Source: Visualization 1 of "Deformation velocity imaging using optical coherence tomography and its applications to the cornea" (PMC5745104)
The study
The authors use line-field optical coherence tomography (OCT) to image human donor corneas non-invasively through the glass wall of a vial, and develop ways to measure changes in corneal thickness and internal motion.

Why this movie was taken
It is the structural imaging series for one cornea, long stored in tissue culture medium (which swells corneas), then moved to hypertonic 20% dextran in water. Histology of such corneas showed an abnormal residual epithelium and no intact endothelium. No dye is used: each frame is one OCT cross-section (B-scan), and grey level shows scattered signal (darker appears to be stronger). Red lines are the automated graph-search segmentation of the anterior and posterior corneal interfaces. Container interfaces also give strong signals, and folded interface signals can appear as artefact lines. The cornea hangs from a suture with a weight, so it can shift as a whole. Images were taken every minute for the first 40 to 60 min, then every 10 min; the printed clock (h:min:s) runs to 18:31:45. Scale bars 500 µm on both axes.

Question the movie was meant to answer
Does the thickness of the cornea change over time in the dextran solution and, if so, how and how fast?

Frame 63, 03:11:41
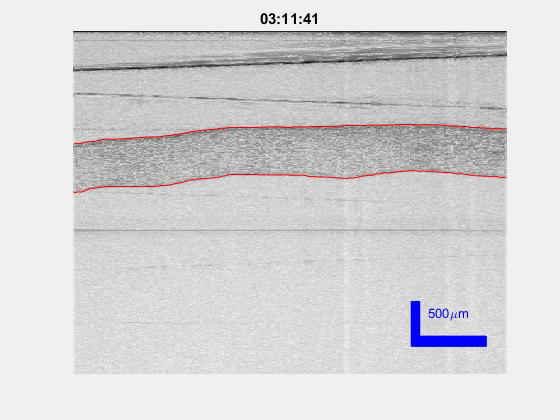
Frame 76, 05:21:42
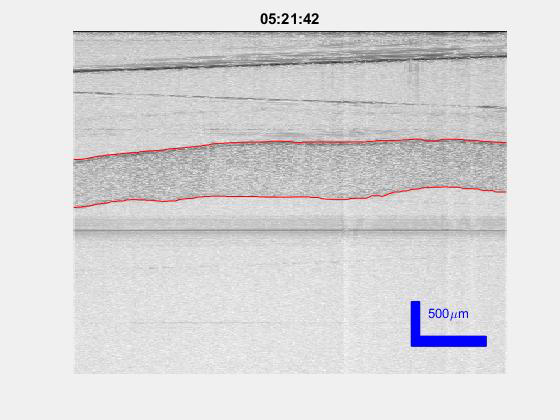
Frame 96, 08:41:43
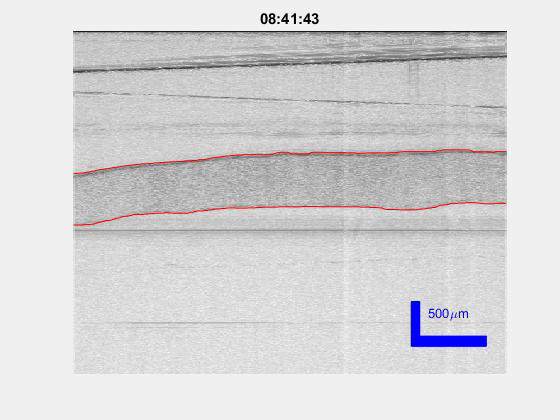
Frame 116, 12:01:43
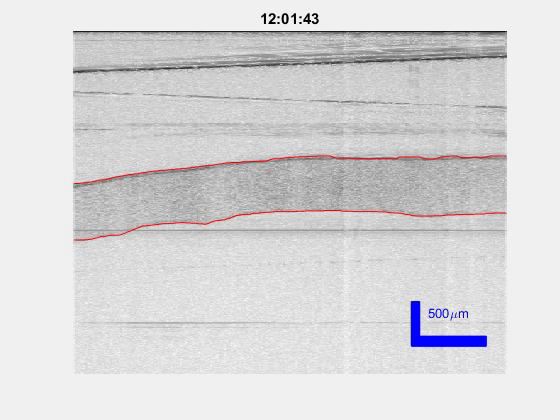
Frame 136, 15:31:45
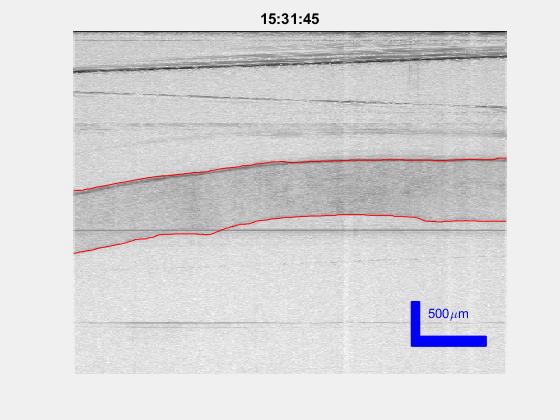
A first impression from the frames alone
Thickness overshoots, then the cornea re-swells for over 14 h in the same dextran bath. Frames show a minimum near 0.53-0.55 mm around 03:11, then flank thickening to about 0.66-0.73 mm by 18:31, with no plateau at the end. A simple osmotic balance would level off. In general, a slowly permeating solute causes shrinkage followed by recovery, so dextran entry is a natural cause, but it is not seen here. Other candidates (inference): a low-molecular-weight dextran fraction, bath dilution by expelled tissue water, or a stroma with altered fixed charge in a salt-free bath ('dextran in water' should change ionic strength and could itself raise proteoglycan swelling pressure). The low-salt explanation is not raised in the notes.

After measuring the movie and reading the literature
Cornea thins in dextran, then slowly swells again
A swollen donor cornea placed in concentrated dextran, a sugar polymer, thins for about three and a half hours and then thickens again for the remaining 15 hours of the movie, a rebound that the source paper itself plots and attributes to dextran seeping into the tissue.

A donor cornea stored in culture medium swells. Moved into 20% dextran, it should lose that extra water. This movie shows it doing so and then partly reversing.

The cause is untested here: no dextran, salt, osmolality or tissue weight was measured. What is seen, in one cornea, is re-thickening. Mean thickness falls from 1376 µm to 545 µm near 3.5 h, then rises to about 698 µm at 18.5 h without levelling. Every one of 43 lateral bins is thicker at the end than at the trough. Tilt accounts for about 9 of roughly 150 µm, container lines stay still, and a separate grey-level edge, which also recovers the early thinning, rises 23%.

The flanks do gain more: about 180 to 210 µm at the ends of the section against 70 µm right of centre. That band rose, fell and rose again as the posterior contour changed, so shifting tissue and local swelling cannot be told apart.

The velocity movie shows the same cornea, not a second one. Its posterior motion reverses close to the thickness minimum and is positive in 29 of 33 later frames. Integrated, it matches the direction of thickness change in 7 of 7 intervals but its size within 15% in only 3 of 7; in the last interval it predicts 38 µm where 9 µm is seen. I use it for direction only.

Slow dextran entry is the best inference. In one pair of corneas, removing endothelium and Descemet's membrane gave faster thinning, an earlier and higher minimum and a thicker end point. Dextran T500 is reported to enter corneas. One pair is thin evidence, and the dextran was not seen.

Bath dilution cannot drive re-swelling. The reader's low-salt idea remains possible as a contributor, since the solution was made in distilled water, but two of two corneas in a commercial medium re-swelled too. Its salt content was not checked. Those curves flatten late, which fits the expectation that an osmotic balance levels off, only after this movie ends for one of them.

The finding is ordinary in the context of its source. The paper plots the curve (Fig. 1e), shows the reversed velocity (Fig. 2d) and attributes the rebound to dextran diffusion. Only the salt question is left, and it needs paired corneas in dextran with and without salt, with osmolality and wet weight followed over time.

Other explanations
1. Tilt or segmentation artefact: against, about 9 of 150 µm from tilt, grey edge +23% and 43 of 43 bins; for, the red line partly coincides with the fixed line in frame 154 only. Under 2%.
2. Refractive-index drift at fixed n = 1.37: to fake +27% the index would have to rise to about 1.74 (calculation), and added water should lower it. Under 2%.
3. Bath dilution by expelled water: ends when outflow ends, and re-swelling takes water back, so it cannot drive re-swelling (inference; bath volume not given). Under 2%.
4. Salt-free bath raising proteoglycan swelling pressure: for, dextran was in distilled water and this cornea shows no plateau by 18.5 h; against, 2 of 2 corneas in commercial THIN-C also re-swell. THIN-C's salt content was not checked and no matched control exists. About 7% as main cause, perhaps 25% as a contributor.
5. Small-chain dextran fraction entering first: a variant of the best explanation, linked to polydispersity in PMC3501186; untested, included in the 80%.
6. Tissue breakdown in old tissue (49 to 98 days of storage): not excluded; against, the two corneas stored 16-17 days also re-swell. About 7%.

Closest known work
PMC5745104 (source, opened): the same finding in the same cornea, plotted and explained; nothing new is left in the observation. PMC3501186 (opened, selected passages): Dextran T500 enters corneal tissue despite its size, probably through polydispersity; same mechanism, no continuous thickness trace in the passages read. Schnitzler et al. (source ref. 19; not opened, known only through the source text): visually similar thickness curves with damaged and undamaged endothelium. PMC4697791 (abstract opening only, not opened): fluid and osmotic pressure model with fixed charge for the corneal endothelium, relevant only to the low-salt rival. What the source leaves open is only the possible salt contribution, which is untested.

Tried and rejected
Tilt correction, container-line drift and attraction of the segmentation to the fixed line were tested and do not explain the rise. A first grey-edge measure left out the right side and had an outlier; it was replaced by a whole-width one with a positive control. Only one step above 15 µm between frames was found after 190 min, near frame 150. Velocity colours were decoded and used for direction only, because rates disagree in 4 of 7 intervals. Nine literature searches found no closer openly readable paper.

